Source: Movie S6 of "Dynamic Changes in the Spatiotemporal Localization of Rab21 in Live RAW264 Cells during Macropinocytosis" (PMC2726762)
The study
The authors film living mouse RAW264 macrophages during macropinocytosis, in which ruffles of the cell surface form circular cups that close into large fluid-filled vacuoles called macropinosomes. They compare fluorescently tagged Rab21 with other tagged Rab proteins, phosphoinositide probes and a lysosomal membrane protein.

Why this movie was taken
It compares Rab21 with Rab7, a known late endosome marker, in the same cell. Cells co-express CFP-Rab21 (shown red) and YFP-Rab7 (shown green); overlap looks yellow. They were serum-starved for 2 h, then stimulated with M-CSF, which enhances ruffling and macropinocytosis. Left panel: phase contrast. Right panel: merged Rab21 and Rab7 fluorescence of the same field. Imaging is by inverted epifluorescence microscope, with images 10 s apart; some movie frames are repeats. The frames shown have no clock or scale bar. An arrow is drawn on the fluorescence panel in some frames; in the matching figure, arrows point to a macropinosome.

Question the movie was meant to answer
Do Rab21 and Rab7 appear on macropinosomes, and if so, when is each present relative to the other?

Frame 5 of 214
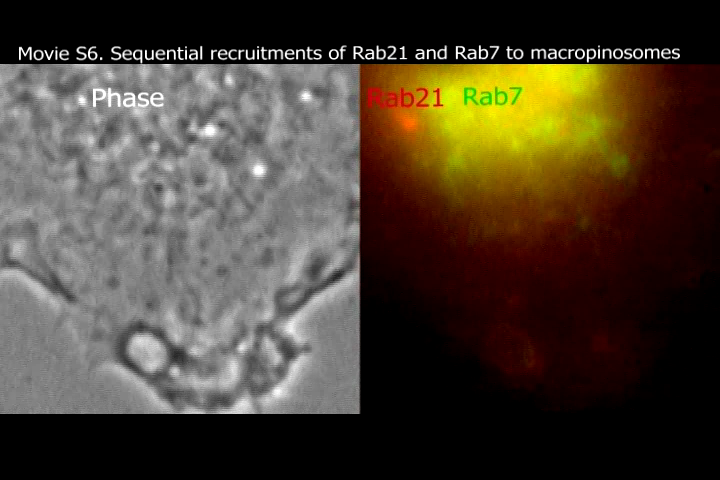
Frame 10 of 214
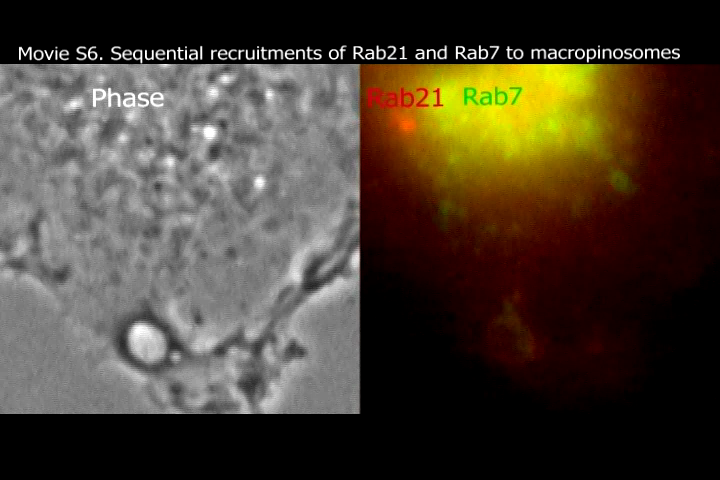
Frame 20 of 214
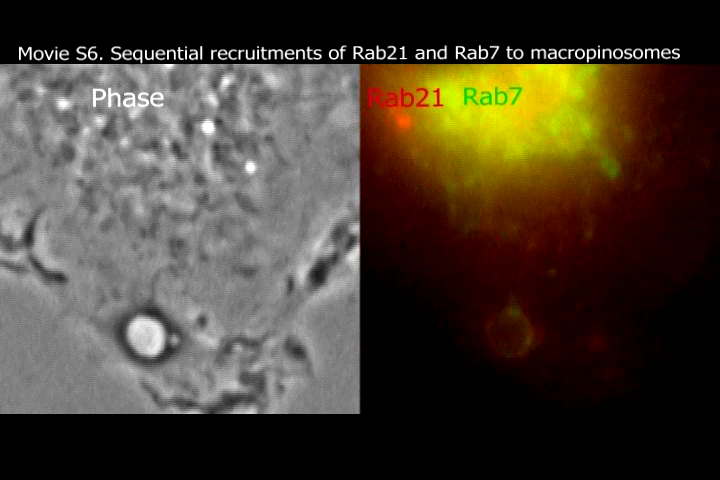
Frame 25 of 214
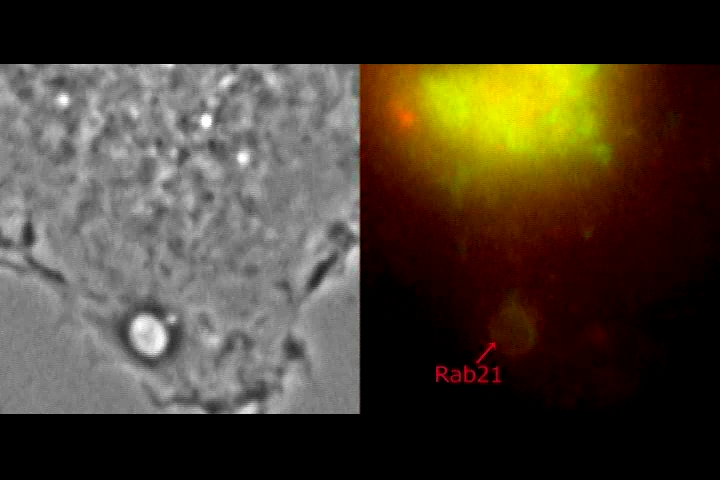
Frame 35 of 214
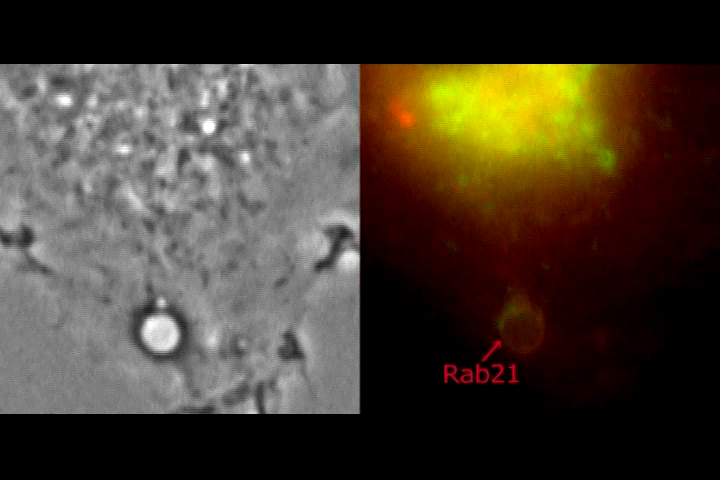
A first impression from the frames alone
The satellite vesicle and then the Rab7 patch travel round the macropinosome in the same direction, as if the vacuole rolls. Seen: the small vesicle starts on the outward, ruffle-facing side (5-20), passes the ruffle-facing shoulder (25), reaches the inward pole (31-43) and continues to the flank away from the folds (45-67) before leaving. It covers roughly 150 degrees with no clear reversal. The brightest Rab7 patch later goes from the inward pole (70-73) along the flank away from the folds (79-85) to the outward side (91), in the same sense. The notes treated these as separate contacts and unstable patches. Inference: retrograde cortical flow or one-sided motor pulling could roll the vacuole with membrane attached. Rolling could also spread locally delivered Rab7 round the rim. It would not by itself explain the rise in total Rab7. The patch may instead be several docked vesicles, and the satellite may simply have been carried inward past the vacuole.

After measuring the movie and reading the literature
Vesicle and Rab7 patch circle vacuole without rolling
Beside one newly swallowed fluid vacuole, a small vesicle and later a bright Rab7 patch shift round it in the same direction, but they do not turn together, and most of this can come from the vesicle moving inward and the vacuole later sliding past a nearly still patch.

The decisive test, a fixed mark on the vacuole membrane, cannot be run on this movie, and there is one event. With that said, the first reader's motion is largely real, while a single rolling vacuole is not supported.

A small phase-bright vesicle goes from the ruffle side to the inward pole of one new macropinosome, -36 to 110 degrees between frames 7 and 47, then detaches inward. Later the brightest Rab7 patch shifts in the same sense, from the inward pole along the flank and perhaps to the outward side. The last link is uncertain because a second peak was already on the outward side.

Rolling requires marks on one rim to turn together. In frames 12 to 27 they do not: the pole Rab7 peak stays at 74-80 degrees while the vesicle advances 59 degrees. The rim fit sums to 5 degrees, with a 30-degree control recovered. The best constant rate for the pole peak there is zero, against 21 degrees per exposure for the vesicle over frames 7-47.

From 57 to 87 the patch hardly moves in the field while the vacuole goes by. A fixed patch fits slightly better than rolling (3.7 against 4.0 pixels) and clearly better than a patch fixed to the vacuole (7.5). This does not extend further: over 57 to 97 rolling fits better (6.7 against 9.9), and after 87 the patch follows the vacuole. One step, 27 to 32, gives 40 degrees for both rim and vesicle, and labelled material keeps company with the vesicle. A brief or late turn therefore remains possible. Bulk flow does not explain the vesicle: surrounding texture moves at most 2 pixels per step by a method that recovers an imposed shift.

Other movies give fragments. In S7 a Rab21 patch stays nearly still as a vacuole passes, though it may lie off the rim. In S5 a vesicle passes a vacuole inward in the opposite sense; in S4 the neighbour stays on one side and disappears. None of the five repeats the whole pattern.

The paper treats only the order of Rabs. Figure 6 shows the vesicle and labelled material, and Figure 7 a labelled stalk, without comment. Rab7-bearing vesicles gathering at young macropinosomes are known in Dictyostelium, and phagosomes are known to rotate. What is left is one sliding vesicle, plus a caution: angle about a moving organelle can imitate rotation. The force, the docking and any membrane transfer are untested.

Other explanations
1. One continuous roll carrying satellite and membrane: about 7%. For: same sense; (e), (f), (g). Against: different turning rates on the same rim (0 against 21 deg per exposure) and satellite detachment. The oval axis turns only 36 to 52 deg over frames 7-42 while the satellite turns 136 deg, weak evidence in a fluid vacuole.
2. A brief or late turn of the vacuole (27-32, or 82-92) added to separate motions: about 25%, compatible with the best explanation. For: rim fits of 40, 30 and 75 deg in those steps. Against: those are also steps in which the vacuole shifts, the 87-92 shift being 23 px, and the patch identity there is unsure.
3. Several docked vesicles changing brightness, so no single patch moves: about 35%, compatible with the best explanation. For: two to four peaks in most exposures.
4. Satellite carried by bulk cortical flow: about 5%, against (d).
5. Arrows, drift, repeated frames or misregistration: under 3%. Arrows masked, one frame per exposure, red granule steady from frame 27. Fluorescent ring sits about 1,-3 px from the phase centre, varying by up to about 4 px: this biases angles slightly, not positions in the field.

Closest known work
Nearest, opened in passages: PMC8980073. In Dictyostelium, small Rab7-positive macropinosomes gather round and fuse with new Rab5-positive ones, with a similar appearance reported in HT1080 cells. Same: Rab7-bearing vesicles beside a young macropinosome. Differs: organism, fusion demonstrated, no motion round the rim described in the passages read.
PMC9512794, opened in passages: RAW264.7 phagosomes holding anisotropic beads rotate during centripetal transport. Same: rotation of a macrophage vacuole. Differs: a real fiducial, and phagosomes.
PMC4179697, opened in passages: the authors' review, Rab order and centripetal movement, no rotation found.
PMC11304332 and PMC13143211: only abstract openings seen.
Left as new: one descriptive event, a satellite sliding from the outward to the inward side of a macropinosome. Not found in 7 searches, which is not proof of absence.

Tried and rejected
Simple rolling as one process: rejected on the differing rates. Field-fixed patch for the whole movie: also rejected, it holds only for 57-87. My earlier statement that a fixed patch predicts angles to frame 97 within about 11 deg is true of angle only; its position has moved by then. Rim-rotation steps sum to +205 deg over frames 12-97, none strongly backward (one step of -10); taken alone this favours turning, but about 165 deg falls in steps 27-32, 72-77, 82-87 and 87-92. Window correlation was usually higher in vacuole than field coordinates, as the whole ring moves with the vacuole. S7: field-fixed 4.8 px, vacuole-fixed 24.7, rolling 6.3 (first gap uneven), but that patch lies 53-62 px from a vacuole whose bright radius is about 23 px, so it may not be on the rim, and early S7 frames were dropped for wrong segmentation. Main tracking failed after frame 127.

